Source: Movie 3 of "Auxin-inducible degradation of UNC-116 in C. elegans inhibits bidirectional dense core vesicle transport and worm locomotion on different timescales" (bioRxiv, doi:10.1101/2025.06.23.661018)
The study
The authors put a degron tag (AID*-ALFA) on endogenous UNC-116, so that the protein is degraded when the plant F-box protein TIR1 is expressed and the synthetic auxin K-NAA is present. They examine cargo transport in a neuron and whole-worm locomotion.

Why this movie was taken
It belongs to the crawling assay. Adults, grown from synchronised L1 larvae for 72 hours with or without 1 mM K-NAA, were placed on agar plates without food and filmed through a stereo microscope. Images are binary masks: worms black, background white; there is no fluorescent marker. Eight panels: left column without K-NAA (-, blue labels), right column with K-NAA (+, red labels). Rows from top: N2 (wild type); unc-116(deg), tag without TIR1; unc-116(rf), apparently the reduced-function mutant rh24sb79; unc-116(deg);sTIR1, apparently the strain called uTIR1 in the text, with TIR1 under the eft-3 promoter. Clock in min:s, 00:00 to 00:29; about 16.6 frames per second. Scale bar 1 mm.

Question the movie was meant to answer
How do worms of each strain crawl, with and without K-NAA?

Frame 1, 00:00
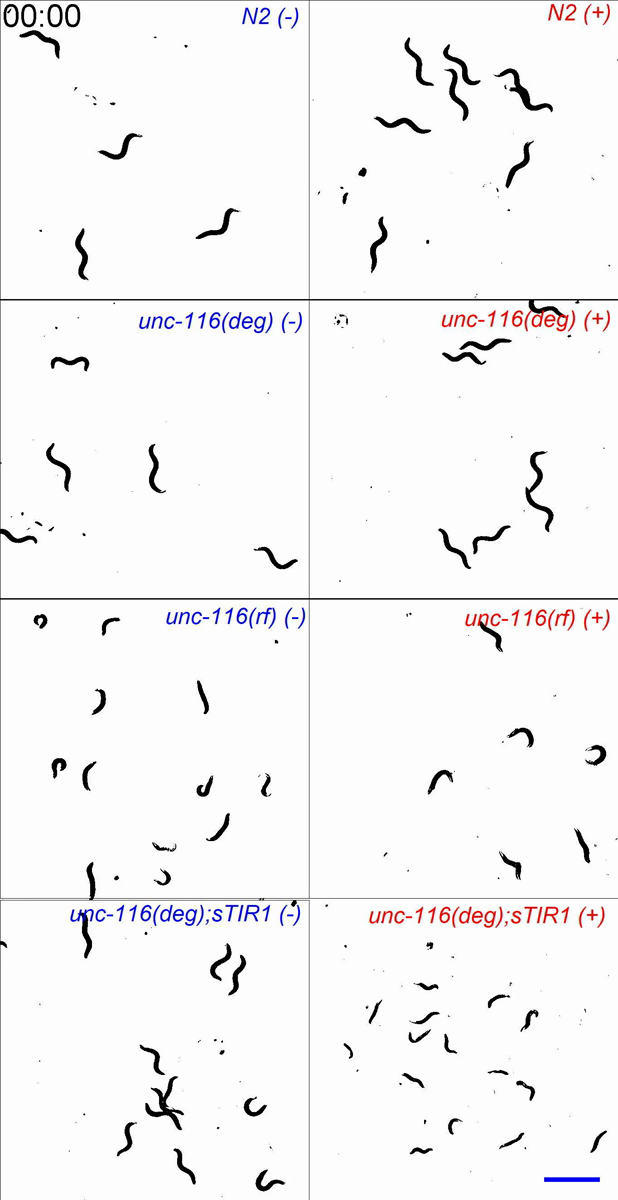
Each worm crawls by passing a wave of dorsal and ventral bends along its body: motor neurons contract body-wall muscle on one side while GABA neurons relax the other, and the bends push against the agar. Motor neurons depend on microtubule transport to supply distant axons and synapses. UNC-116, the kinesin-1 heavy chain, moves cargo toward microtubule plus ends, which in axons mostly point outward. With K-NAA, TIR1 should mark tagged UNC-116 for the proteasome; the experiment asks whether its loss disables crawling, and whether tag, auxin or TIR1 alone does harm.

A still frame gives posture and size, not speed. N2 and unc-116(deg) adults, with or without K-NAA, are about 1 mm long and hold smooth S-shaped bends, so neither tag nor auxin obviously disturbs growth or posture. The unc-116(rf) worms are shorter (about 0.6–0.7 mm), and many are hooked or curled in both conditions, as expected of a mutation independent of auxin. Without K-NAA, unc-116(deg);sTIR1 worms are about 0.84 mm long, roughly 15% shorter than unc-116(deg) worms, and two are C-shaped. TIR1 can deplete some degron-tagged proteins without added auxin (PMC7252403), so mild background loss of UNC-116 could already slow growth; the C shapes could simply be turns. With K-NAA they are only about 0.5 mm long and thin, although all grew for 72 hours. Chronic UNC-116 loss has therefore probably stunted growth, so slow crawling would partly reflect small bodies.

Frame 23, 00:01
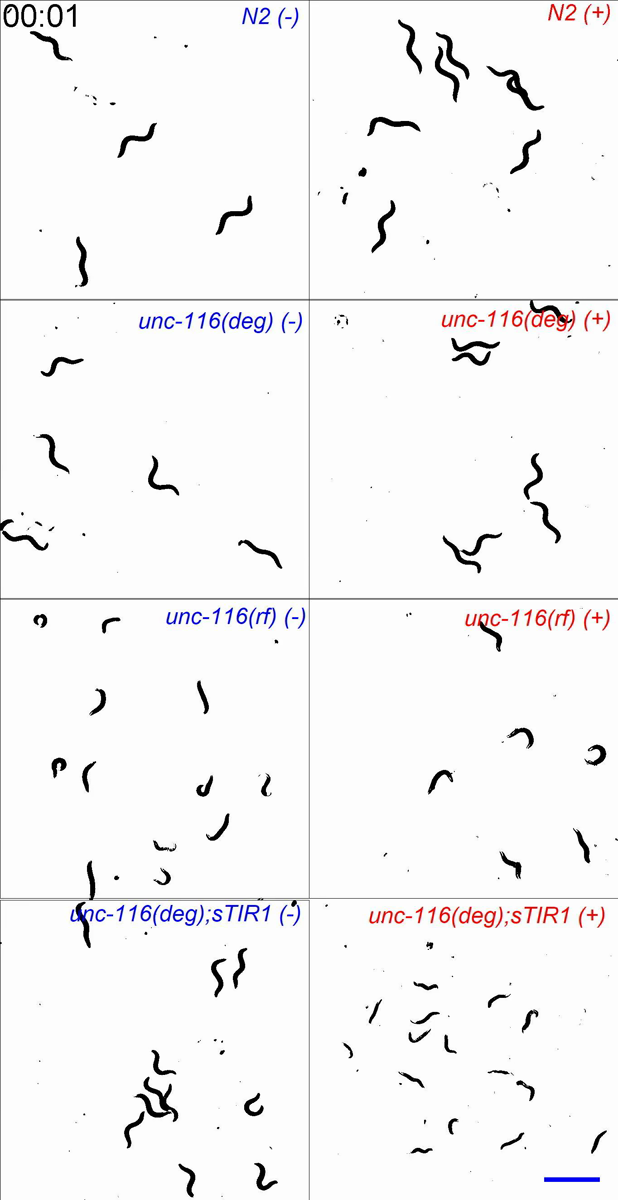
Healthy worms are turning alternating muscle contraction into travel within about 1.4 seconds. In N2 and unc-116(deg), with or without K-NAA, bends pass along the body while it slides along its own curved track, some animals covering roughly a quarter of a body length. In other work, stretch-sensitive motor neurons help pass each bend to the next segment. This travel suggests that neither the tag nor auxin alone blocks the circuit.

Without K-NAA, most unc-116(deg);sTIR1 worms crawl too. One of the two C-shaped animals opens into an S, so its curl was probably a turn; the other stays bent, leaving mild auxin-independent degradation possible.

The unc-116(rf) worms in both conditions and the small unc-116(deg);sTIR1 worms on K-NAA scarcely change shape or place. Small size alone would not stop bending, so poor kinesin-1 supply to motor axons and synapses is a plausible cause, though this interval cannot separate paralysis from very slow movement or a pause.

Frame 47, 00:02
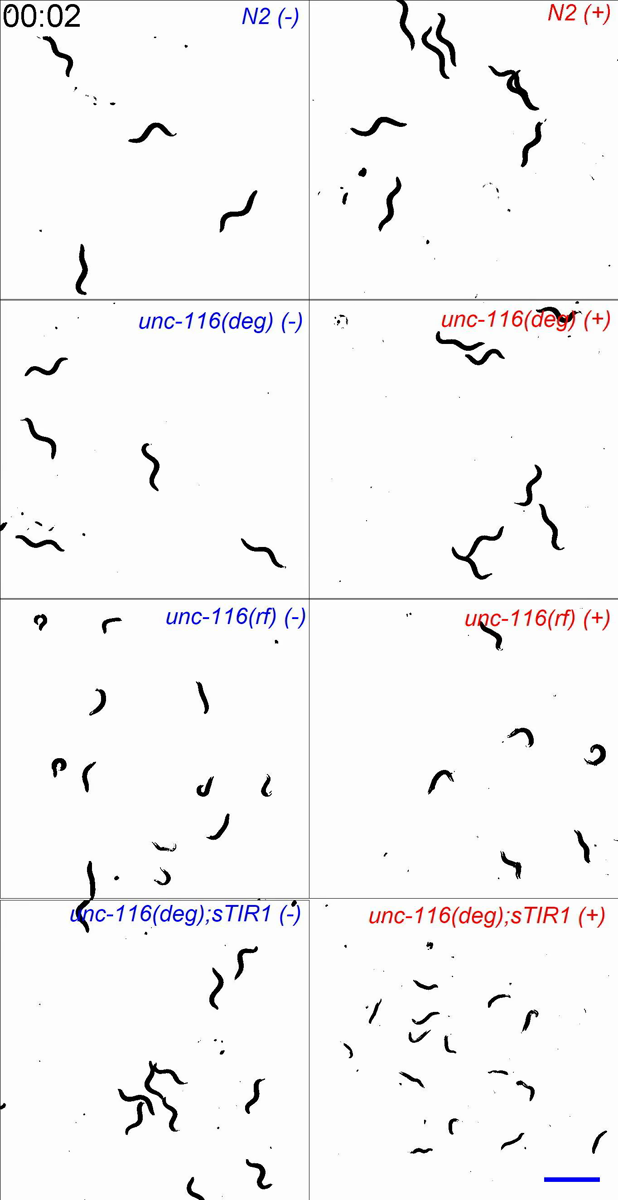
Healthy worms keep making new bends at the leading end, presumably the head, and the body follows each one. One N2 worm without K-NAA shows the order: its front tip points up, flattens, then turns down, and the rest slides into the new arch. Another N2 worm stops and begins to slide backward along its own track, so its low displacement marks a switch of direction. An unc-116(deg) worm without K-NAA likewise backs up, by about 0.3 mm, so the tagged motor supports reversal too. Backward crawling uses bends that travel from tail to head. Other unc-116(deg) worms crawl in both conditions, and touching animals on K-NAA slide apart.

Without K-NAA, the remaining C-shaped unc-116(deg);sTIR1 worm uncoils into an S and its clustered neighbours spread out. Its curl was therefore probably also a turn. It is no evidence for auxin-independent degradation, though partial loss could still be silent in crawling.

The unc-116(rf) worms and the K-NAA-treated unc-116(deg);sTIR1 worms again hold their places and postures beyond slight changes in mask outline. A second quiet interval across so many animals makes chance pausing less likely, but very slow crawling remains possible.

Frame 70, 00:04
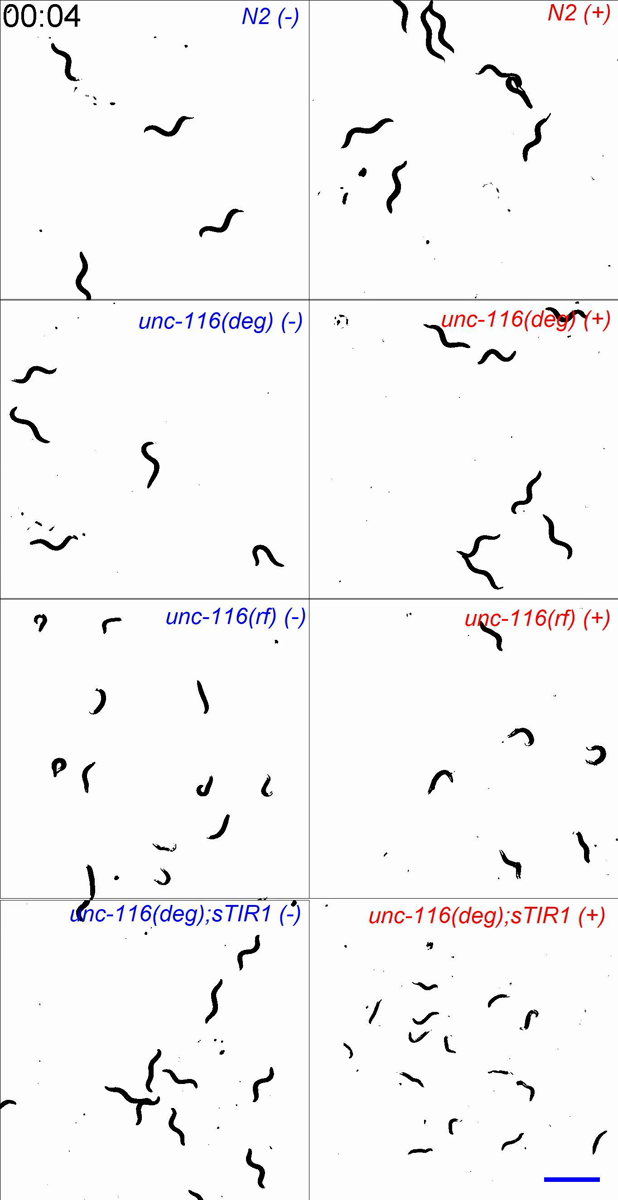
Healthy worms can switch direction as well as crawl. A wild-type worm without K-NAA backs along its own track for the whole interval, covering about 0.4 mm. An unc-116(deg) worm without K-NAA ends a reversal of roughly 1.5 s and resumes forward with a head bend so deep that its shallow S folds into an arch. The tagged motor therefore supports both the switch and strong, one-sided contraction of body-wall muscle. In other work, worms taken off food search with frequent reversals and turns, and longer reversals more often end in a sharp turn (PMC3614513). N2 and unc-116(deg) worms on K-NAA keep advancing, as do several unc-116(deg);sTIR1 worms without it.

By contrast, most unc-116(rf) worms have kept their hooks or curls for about 4 s, long enough for the C-shaped unc-116(deg);sTIR1 worms without K-NAA to uncoil. Their bends thus look held rather than steps in a turn, perhaps because excitation and inhibition of muscle no longer alternate. The small K-NAA-treated unc-116(deg);sTIR1 worms also hold their places, in mostly shallow bends. Synaptic vesicle precursors rely mainly on another kinesin, UNC-104, so other UNC-116 cargoes may matter here: mitochondria stay in the cell body when kinesin-1 fails, and dense core vesicles move slowly in unc-116(rf) (PMC11423817).

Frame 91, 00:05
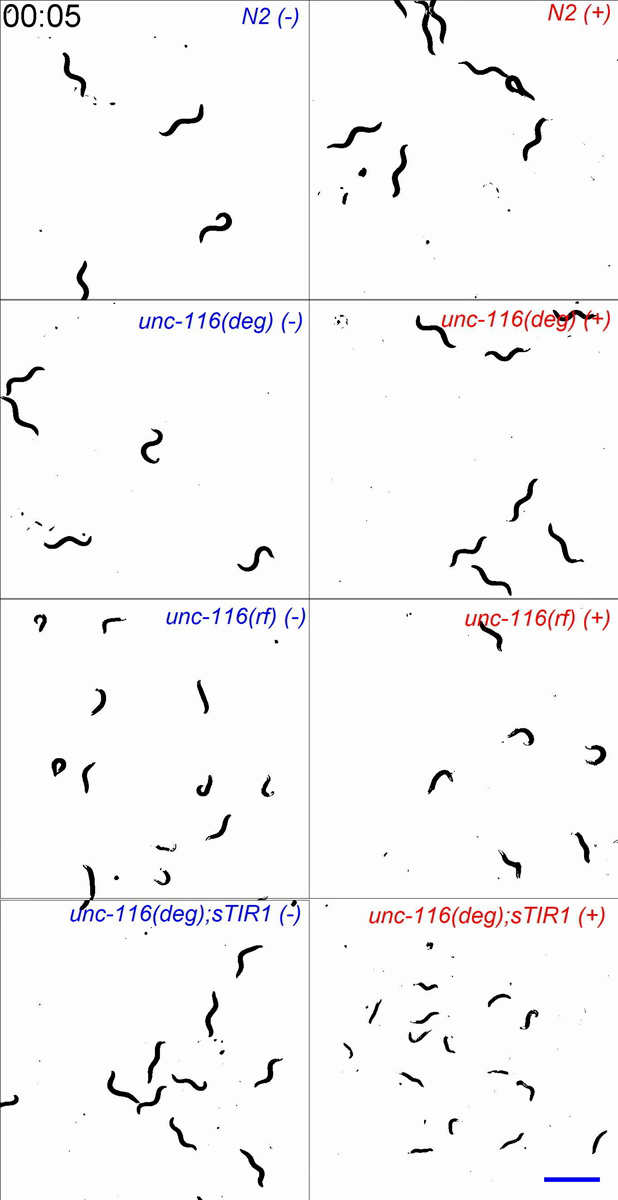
Healthy worms pass deep bends along the body in forward crawling, in reversal and at the switch between them. The arched unc-116(deg) worm without K-NAA crawls forward and opens into an S: its front pushes out with an opposite bend, while the arch stays nearly fixed on the agar and the body slides through it. The arch is therefore part of a propagating wave that also redirects the worm. A neighbour backs up: its tail swings to one side, then curls to the other, while its front is drawn up behind. One wild-type worm without K-NAA ends a reversal of about 2.5 s and hooks its head back sharply, so strong curling is normal when it is brief and probably starts a turn. Presumably head motor neurons set each forward bend and body motor neurons relay it.

Unc-116(deg) worms on K-NAA and unc-116(deg);sTIR1 worms without it also keep crawling. The unc-116(rf) worms still hold their hooks, and the small K-NAA-treated unc-116(deg);sTIR1 worms show no clear travelling bend, so for them the failure includes wave generation or propagation, not only grip on the agar.

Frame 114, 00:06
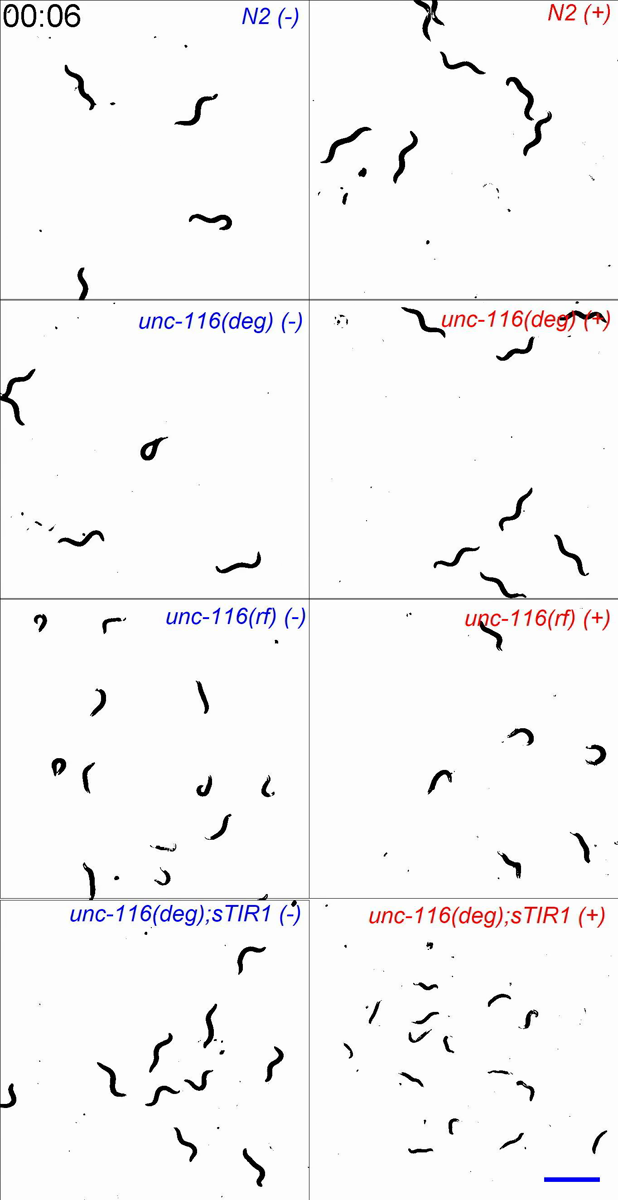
A wild-type worm without K-NAA completes an omega-type turn. Its hooked front end folds alongside the trailing body, runs past the tail and leads off roughly opposite to its old heading, while the rear is drawn around a bend that stays almost fixed on the agar. The sharp hook noted earlier was therefore the start of this turn. In other work, head and neck motor neurons such as SMD and RIV drive such deep bends, usually ventrally; these masks cannot show which side contracts.

The tagged motor supports similar curling: an unc-116(deg) worm without K-NAA closes its S into a loop. On K-NAA, a looped N2 worm opens and separates from its neighbour, so auxin alone does not trap worms in coils.

The unc-116(rf) worms keep comparable hooks unchanged. Their likely defect is in releasing or propagating a bend, since the shape itself is normal. The small unc-116(deg);sTIR1 worms on K-NAA again show no travelling wave, while their untreated siblings keep crawling and separate.

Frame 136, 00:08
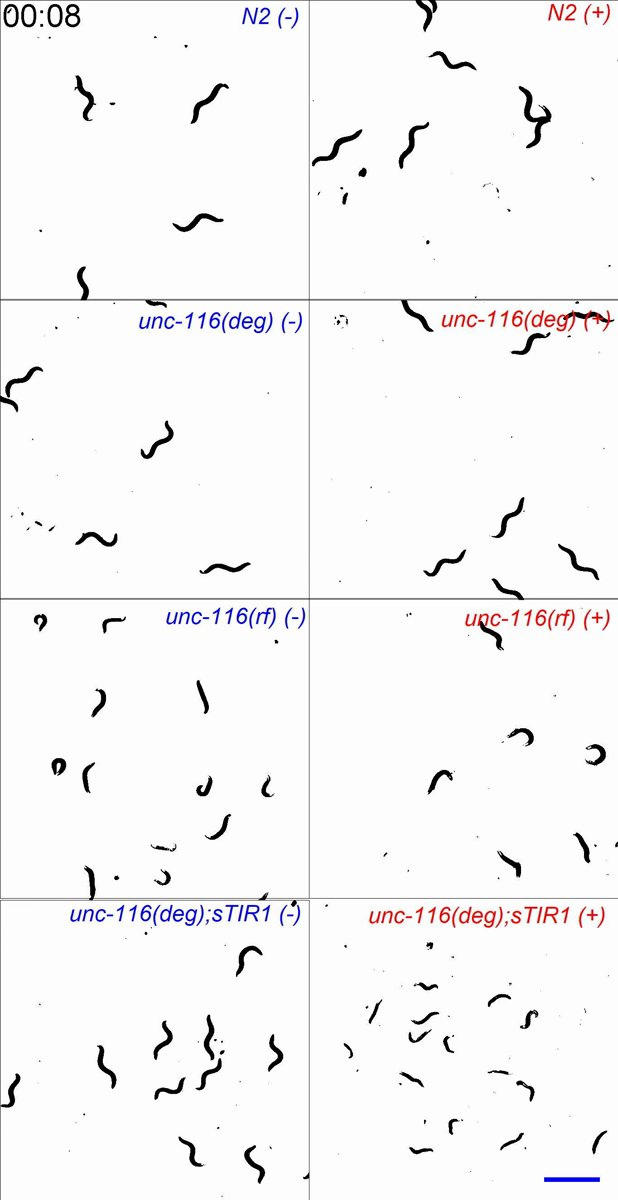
Two healthy worms finish deep turns by passing the bend off the tail. In the wild-type worm without K-NAA, the front leads away with a fresh bend of the opposite sense, while the hook stays nearly fixed on the agar and shortens as the tail slides out of it. The looped unc-116(deg) worm without K-NAA does the same: its head has slid past the tail and leads out, the loop shrinks to a hook, and within about 1.4 s the body is an S. Presumably each segment's contracted muscle relaxes as the opposite side contracts, with GABA neurons helping the release. The tagged motor therefore supports the whole sequence, exit included.

Other N2 and unc-116(deg) worms in both conditions, and untreated unc-116(deg);sTIR1 worms, keep crawling. The unc-116(rf) hooks have now lasted about 8 s, far longer than these turns take to clear. The small K-NAA-treated unc-116(deg);sTIR1 worms stay in place, but not all are frozen: one has gone from a low arch to flat to a shallow trough over several seconds. Its muscle can thus still bend both ways, far more slowly than in healthy worms and without carrying it anywhere.

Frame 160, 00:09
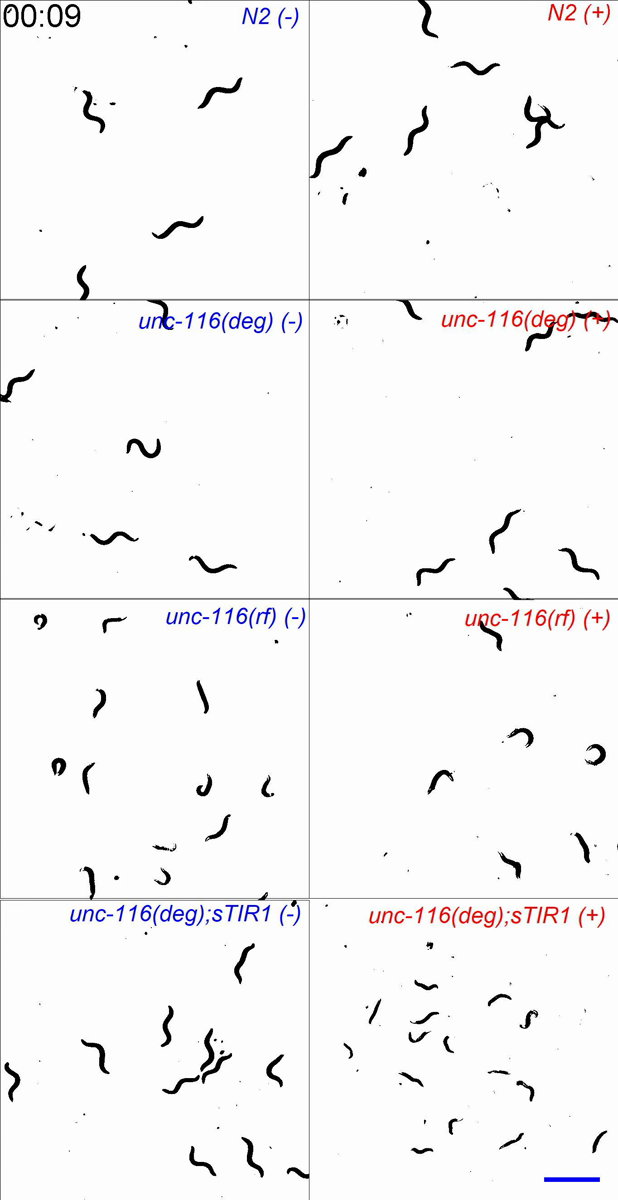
Healthy worms are running the motor rhythm fast enough to estimate it. In a wild-type worm without K-NAA, the leading tip swings down and back up, most of a dorsal-ventral cycle that takes about 1.8 s, or roughly 0.55 per second. A new crest and trough form ahead of an older trough that stays almost fixed on the agar, while the body advances about 0.3 mm. Little of the wave is therefore lost to slipping.

The unc-116(deg) worm without K-NAA that had been looped does not settle into forward crawling. It stops and backs up about 0.3 mm: its tail, still hooked from the turn, now leads and lays down new bends, so the tagged motor supports another quick switch of direction. N2 and unc-116(deg) worms on K-NAA keep travelling, and untreated unc-116(deg);sTIR1 worms keep changing bends.

The unc-116(rf) worms and the small K-NAA-treated unc-116(deg);sTIR1 worms show no travelling wave. One unc-116(rf) worm without K-NAA, straight at first, slowly deepens a bend at one end into a hook while the rest of its body stays still. Muscle at that end can therefore contract, but the bend neither alternates nor spreads, as if relay along the body were failing.

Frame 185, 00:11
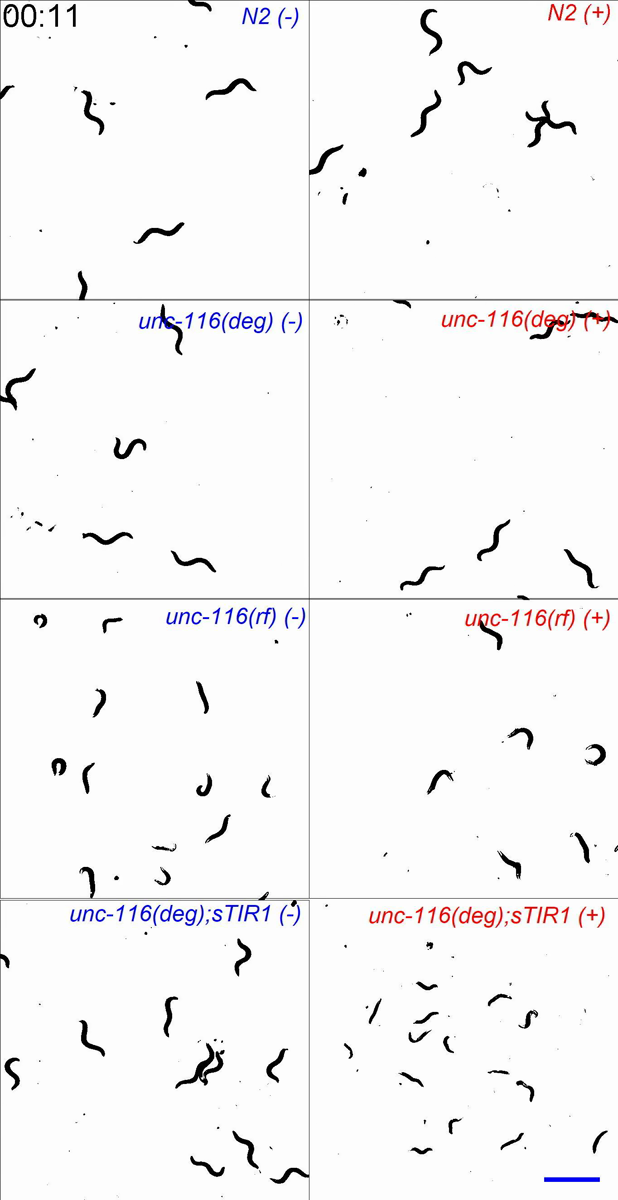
The tagged UNC-116 supports almost slip-free backward crawling in a deeply bent unc-116(deg) worm without K-NAA. Its arch stays nearly fixed on the agar while the body slides through it tail first: the tail pushes out and curls into a new trough on the opposite side, and the old trough runs off the head. Within about 1.5 s the same arch passes from the rear half of the body to the front half, as successive muscle segments take up and release that bend. The circuit can thus relay bends from tail to head as well as from head to tail. Only about 0.3 mm of net travel results, because the body follows such a winding track.

On K-NAA, an N2 worm ends a reversal of about 2 s and folds its front from a shallow wave into a tight arch, probably starting a turn, so auxin leaves reversal and strong bending intact. Unc-116(deg) worms on K-NAA and untreated unc-116(deg);sTIR1 worms keep crawling.

Most unc-116(rf) worms have now held their hooks for about 11 s. Like the small K-NAA-treated unc-116(deg);sTIR1 worms, they pass no visible bend along the body, making brief pauses an increasingly poor explanation.

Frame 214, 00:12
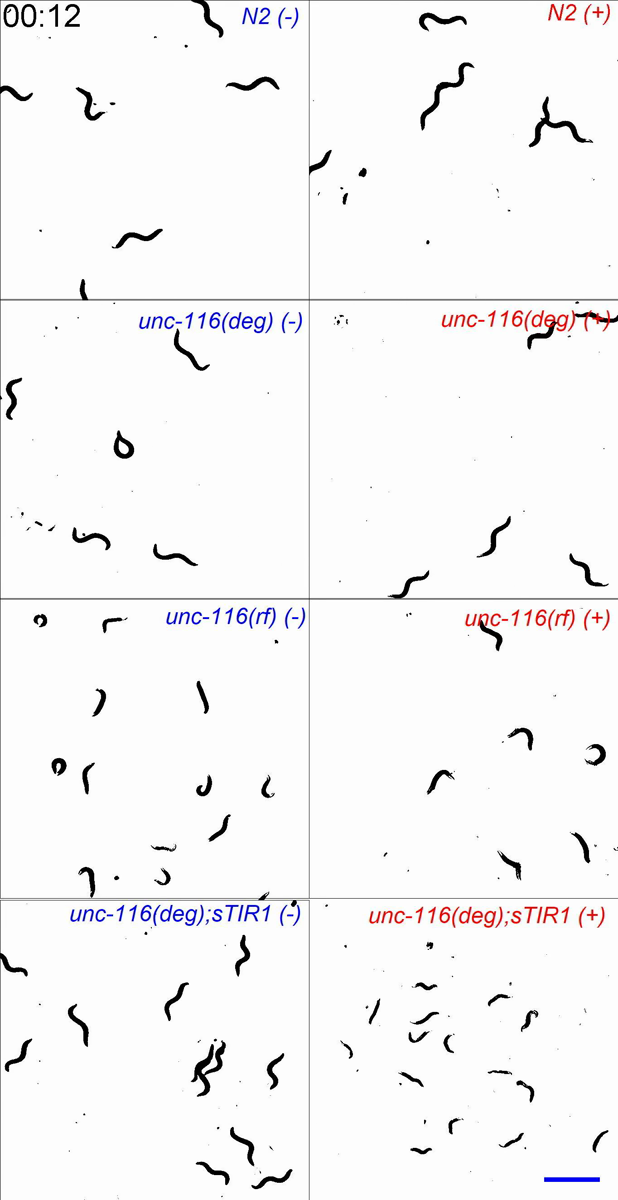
The tagged motor supports the classic sequence of reversal and omega turn. The deeply bent unc-116(deg) worm without K-NAA ends a reversal of about 3 s and curls its head inward: its arch is lost, and the neighbouring trough deepens and extends until the two ends meet in a closed loop. The end that sweeps in was trailing during the reversal, so it is the head, while the tail barely moves. In other work, RIV and SMD motor neurons are implicated in the ventral head bend that starts such a turn (PMC3614513); these masks cannot show which side contracts.

On K-NAA, a wild-type worm that had been backing up leads its body around a bend and heads off roughly at right angles, so auxin leaves steering intact. Untreated N2 worms advance about 0.4 mm in this interval of about 1.7 s, and unc-116(deg) worms in both conditions and untreated unc-116(deg);sTIR1 worms keep crawling.

A healthy worm makes this loop in about a second, whereas most unc-116(rf) curls have lasted about 12 s. The K-NAA-treated unc-116(deg);sTIR1 worms show at most slight outline changes and no travelling wave.

